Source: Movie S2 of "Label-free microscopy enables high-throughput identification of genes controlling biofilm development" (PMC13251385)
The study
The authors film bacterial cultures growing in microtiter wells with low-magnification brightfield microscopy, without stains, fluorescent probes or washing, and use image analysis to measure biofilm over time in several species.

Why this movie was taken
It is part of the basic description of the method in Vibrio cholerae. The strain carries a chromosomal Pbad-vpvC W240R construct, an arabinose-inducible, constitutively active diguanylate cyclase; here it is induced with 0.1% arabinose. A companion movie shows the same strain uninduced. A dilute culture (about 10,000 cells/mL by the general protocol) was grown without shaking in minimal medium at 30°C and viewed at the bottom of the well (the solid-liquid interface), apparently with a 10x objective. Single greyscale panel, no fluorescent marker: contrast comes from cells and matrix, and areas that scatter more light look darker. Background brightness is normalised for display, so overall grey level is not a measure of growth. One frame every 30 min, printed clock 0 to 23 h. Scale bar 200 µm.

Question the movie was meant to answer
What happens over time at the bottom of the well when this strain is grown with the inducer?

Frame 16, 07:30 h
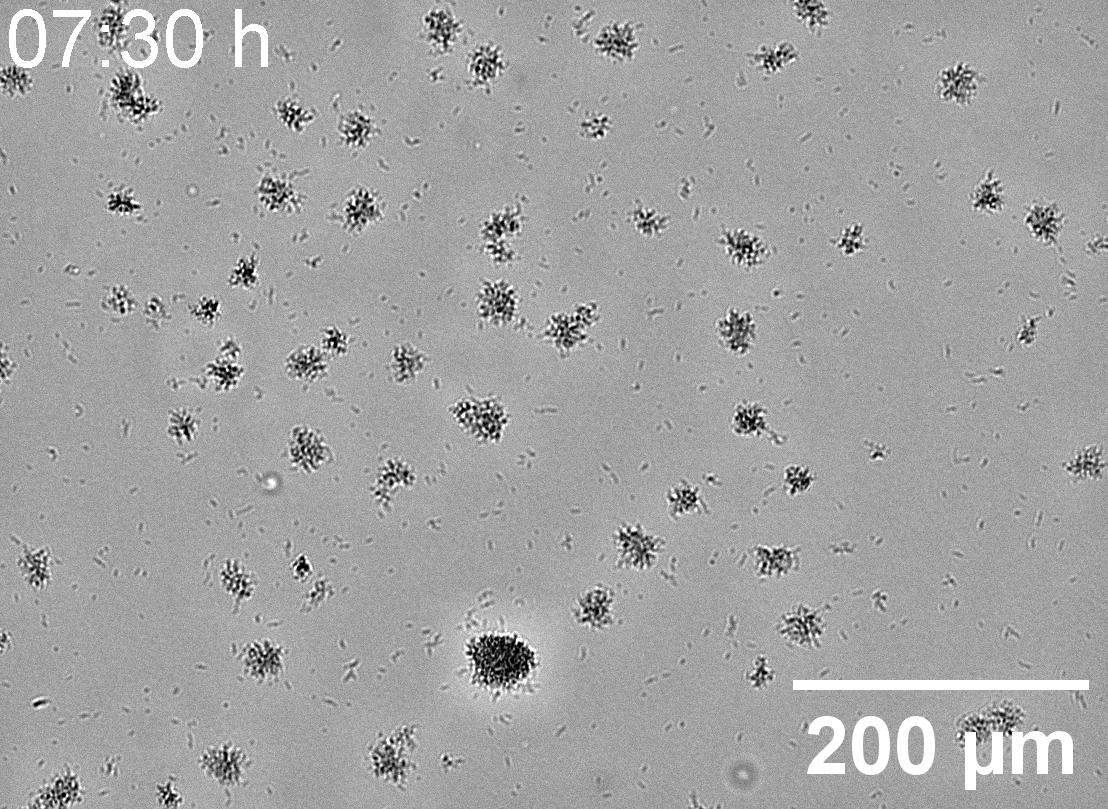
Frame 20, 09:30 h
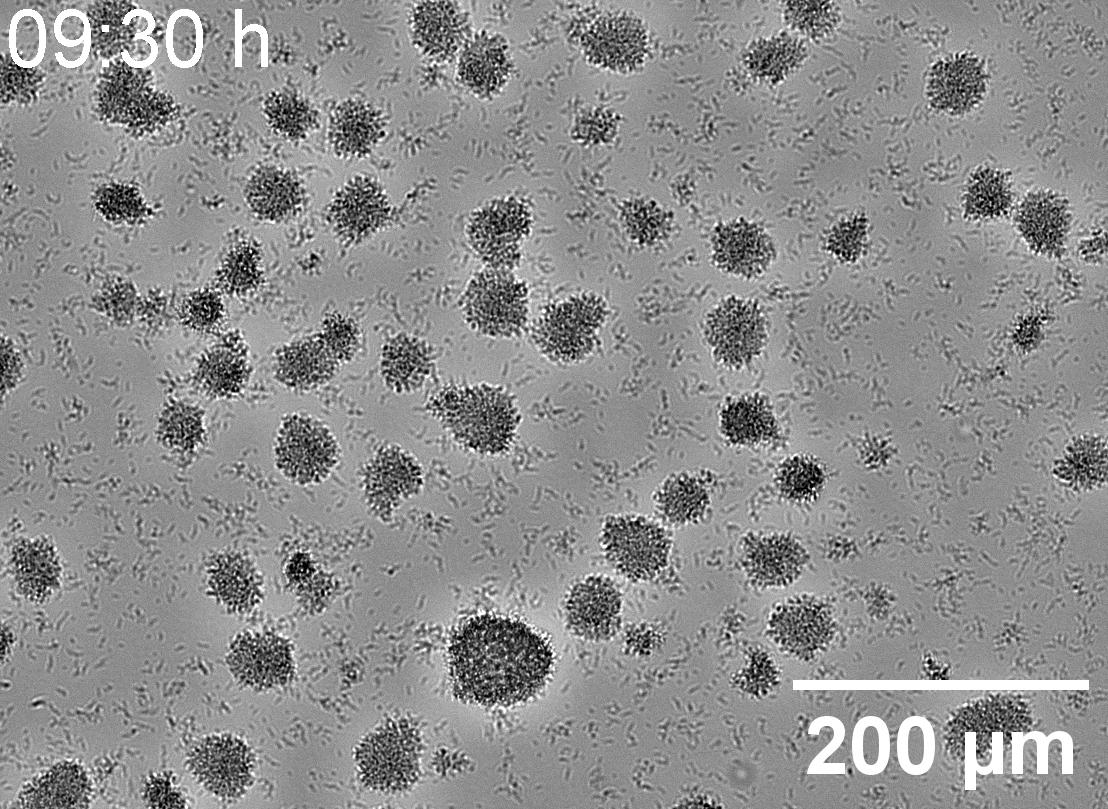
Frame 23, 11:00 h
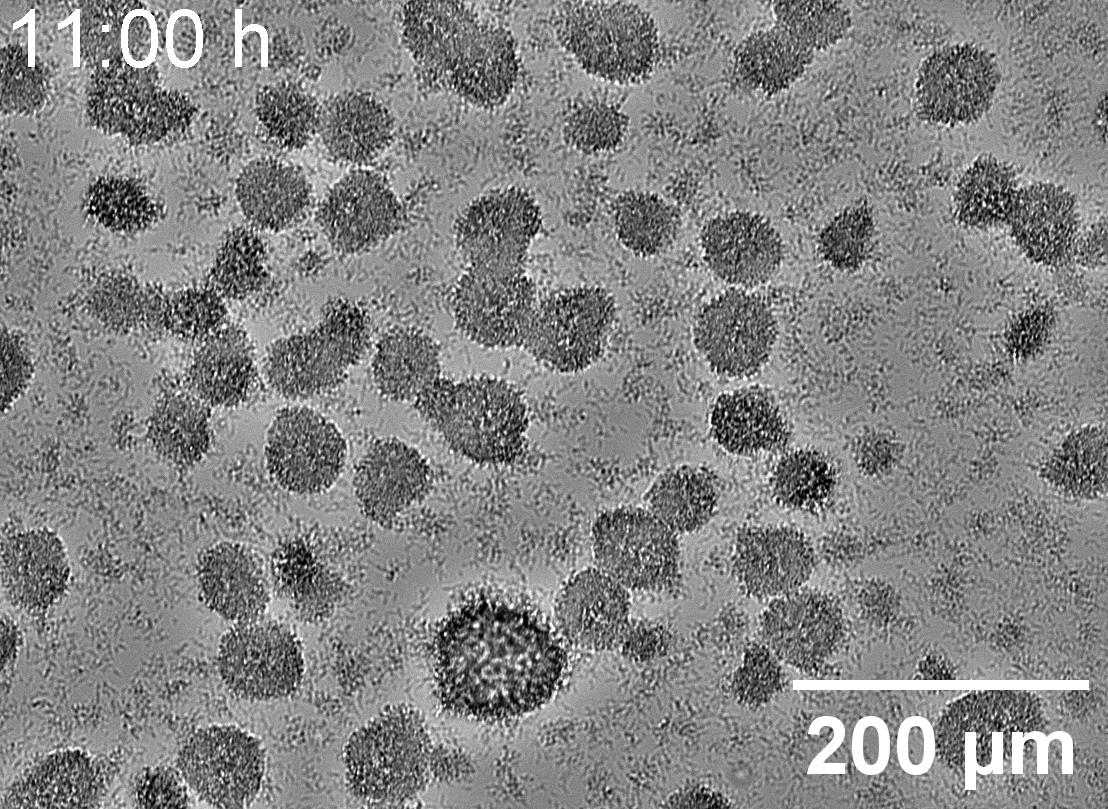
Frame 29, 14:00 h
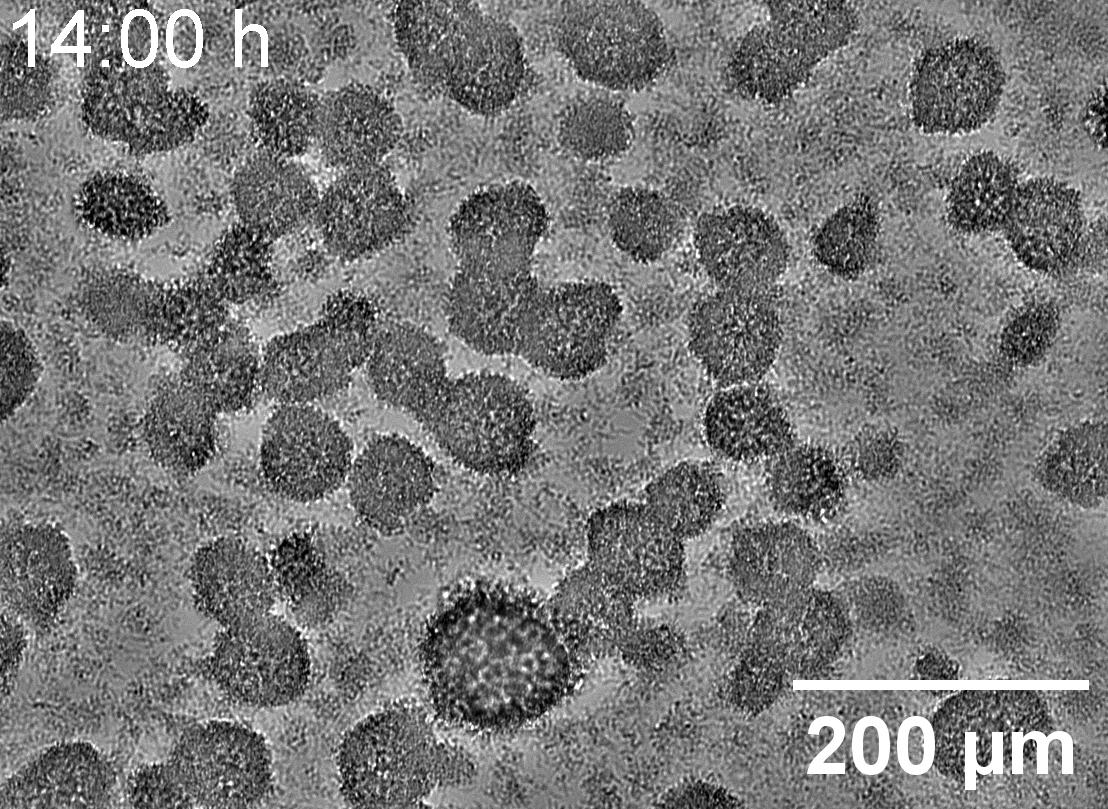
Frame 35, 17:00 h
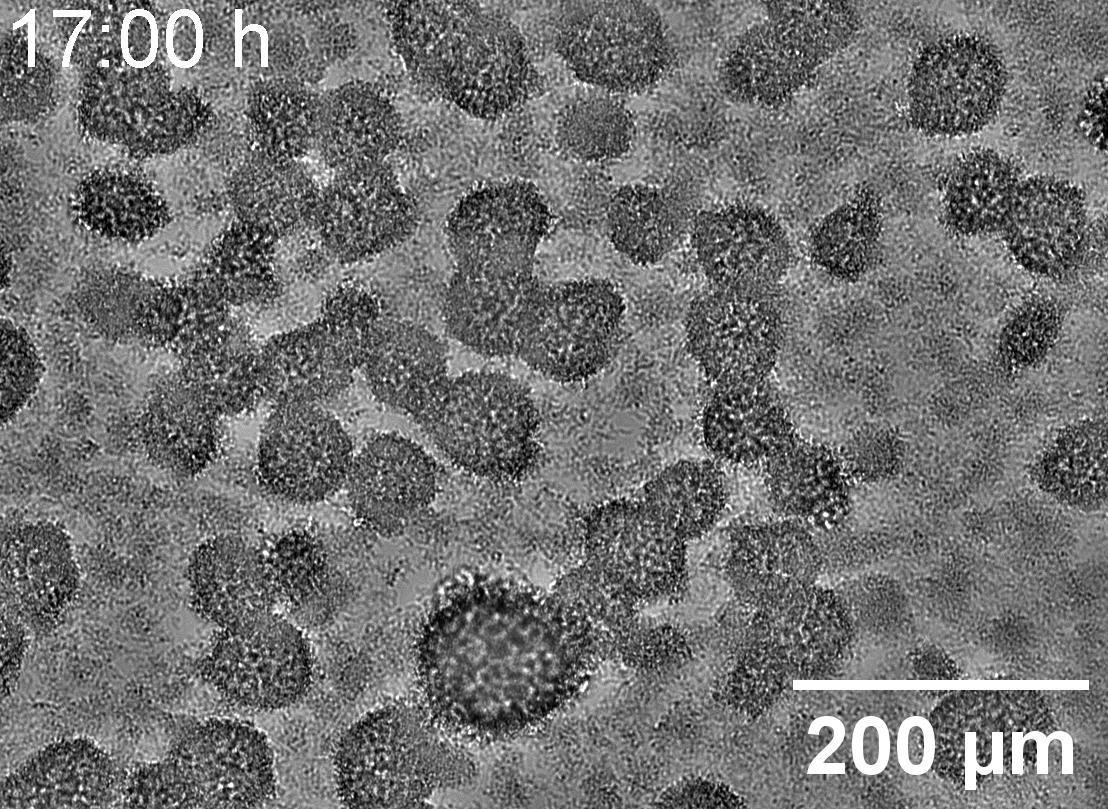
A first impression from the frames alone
Colonies begun by late, ready-made clusters stay narrow and dark while founder colonies spread wide and pale. Seen: several compact clusters appear on previously empty surface between 5:00 and 7:00. Those that can be traced remain darker and often narrower than founder colonies to 23:00. The notes found one dark colony from an early founder, so the link is not absolute. Inference: starting as an aggregate may set a lasting tall or dense architecture, through initial height, pre-made matrix or a different cyclic di-GMP state. The initial geometry would then be remembered for over 15 h.

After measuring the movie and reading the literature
Late-landing clumps start darker, but the difference shrinks
In one movie, 11 of 12 late-appearing small colonies of cholera bacteria, most of them ready-made clumps, were darker than older colonies of the same width at 11.5 hours, but by 23 hours the difference was too small to be sure of, and part of the dark-versus-pale look comes from how the movie's background was evened out.

The first reader proposed that colonies begun by late, ready-made clusters stay narrow and dark to the end. The arrivals and an early darkness are seen; a memory of more than 15 hours is not established.

Ten multi-cell clusters appear between 05:00 and 08:00 on surface that was empty half an hour before, without stage drift. Three such events were accepted in the uninduced movie. Where the clumps come from is not seen.

Twelve late arrivals were measured: nine of these clusters, one that landed as a few cells, and two added by eye. They are narrower than 34 early founders, 49 versus 60 um at 23 h. Widening did not differ detectably after 09:30, though arrivals were slower from 08:30 to 09:30.

Darkness needs care because a local mean was subtracted from the movie. The square halo round the largest cluster gives a box of about 98 pixels, matching the Methods. This pales wide, crowded colonies, and equally dark colonies passed through it already separate the groups (AUC 0.76 at 23 h). Undoing it recovers synthetic darkness with r=0.98.

With the filter undone, arrivals are darker than width-matched founders in 11 of 12 at 11:30 and at 13:00, by 30% and 27%. The excess is 13% at 15:00 and 19:00 and 7% at 23:00, with an interval of -5 to 18% and permutation p=0.13. At 23:00, 9 of 11 are still darker, so a small trace is possible; in the displayed pixels it is 6 of 11.

Several results go against a simple origin story. The darkest colony at 23 h is an early founder. One arrival that landed as few cells is dark, and three arrivals fall below the founder trend at 23 h. Against late few-cell colonies of equal width, arrivals are darker in 3 of 3 at 11:30, but 0 of 2 from 15:00 to 21:00.

The likeliest account is that a settled clump starts with more scattering material per area and founders catch up. Height, packing and matrix are untested, focus may contribute, and optical saturation could mimic the fading. There is one induced field.

In what I read, the paper does not compare colonies by origin; Fig 1A shows the same field. The nearest work found P. aeruginosa aggregates giving tall protrusions a day later. What is left as new is late landing in V. cholerae and a shrinking excess. The deciding test is confocal height by origin over many fields, with raw brightfield images.

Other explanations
1. Display filter pales wide, crowded colonies. SEEN: kernel fitted, uniform mask predicts AUC 0.76, large pale-centred colony becomes darkest when undone. AGAINST as sole cause: 11/12 remain at f24 and f27 with it undone. Major contributor to the 23 h look, about 80%.
2. Late start alone. Fits width after f20 (about 80% for width). For darkness: width-matched late few-cell colonies are paler at f24 (3/3) but not at f31-43 (0/2); about 25%.
3. Focus or optical difference of a raised clump; one focal plane, untested; about 15%.
4. Optical or display saturation making the excess appear to fade; untested; about 30% as a contributor to the fading.
5. Lasting matrix or cyclic di-GMP state: no marker; about 7%.
6. Selection: the first reader picked dark examples; A4, A5 and A11 show arrivals that are not dark at 23 h.

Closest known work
Nearest: PMC4807362 (passages opened). P. aeruginosa flow-cell areas seeded by a preformed aggregate carried a tall protrusion at 24 h. Same: founding as a clump shapes later structure. Different: clumps inoculated at time 0, confocal height. Left as new: V. cholerae, clumps landing 5-8 h late, brightfield only, and an excess that shrinks rather than grows.
PMC4774936 (passages opened): simulations, initial aggregate shape sets fate.
PMC8388712 (search opening only): S. aureus aggregate- versus single-cell-initiated biofilms.
PMC6351105 (search opening only): V. cholerae aggregation in suspension; possible source of clumps.

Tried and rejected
Sixteen arrivals with watershed widths: A9, A12, A14, A16 merged, at edge or badly segmented, dropped. There the unmatched filter-undone test at f47 was null (AUC 0.52). A check returned nothing and is not used. Gaussian kernel fitted the halo worse than a box. Fifteen Movie S1 detector hits not accepted. Landing time did not predict excess at f24 (rho 0.11, p=0.74) or clearly at f47 (rho -0.51, p=0.09). Absolute grey is not comparable between early frames.

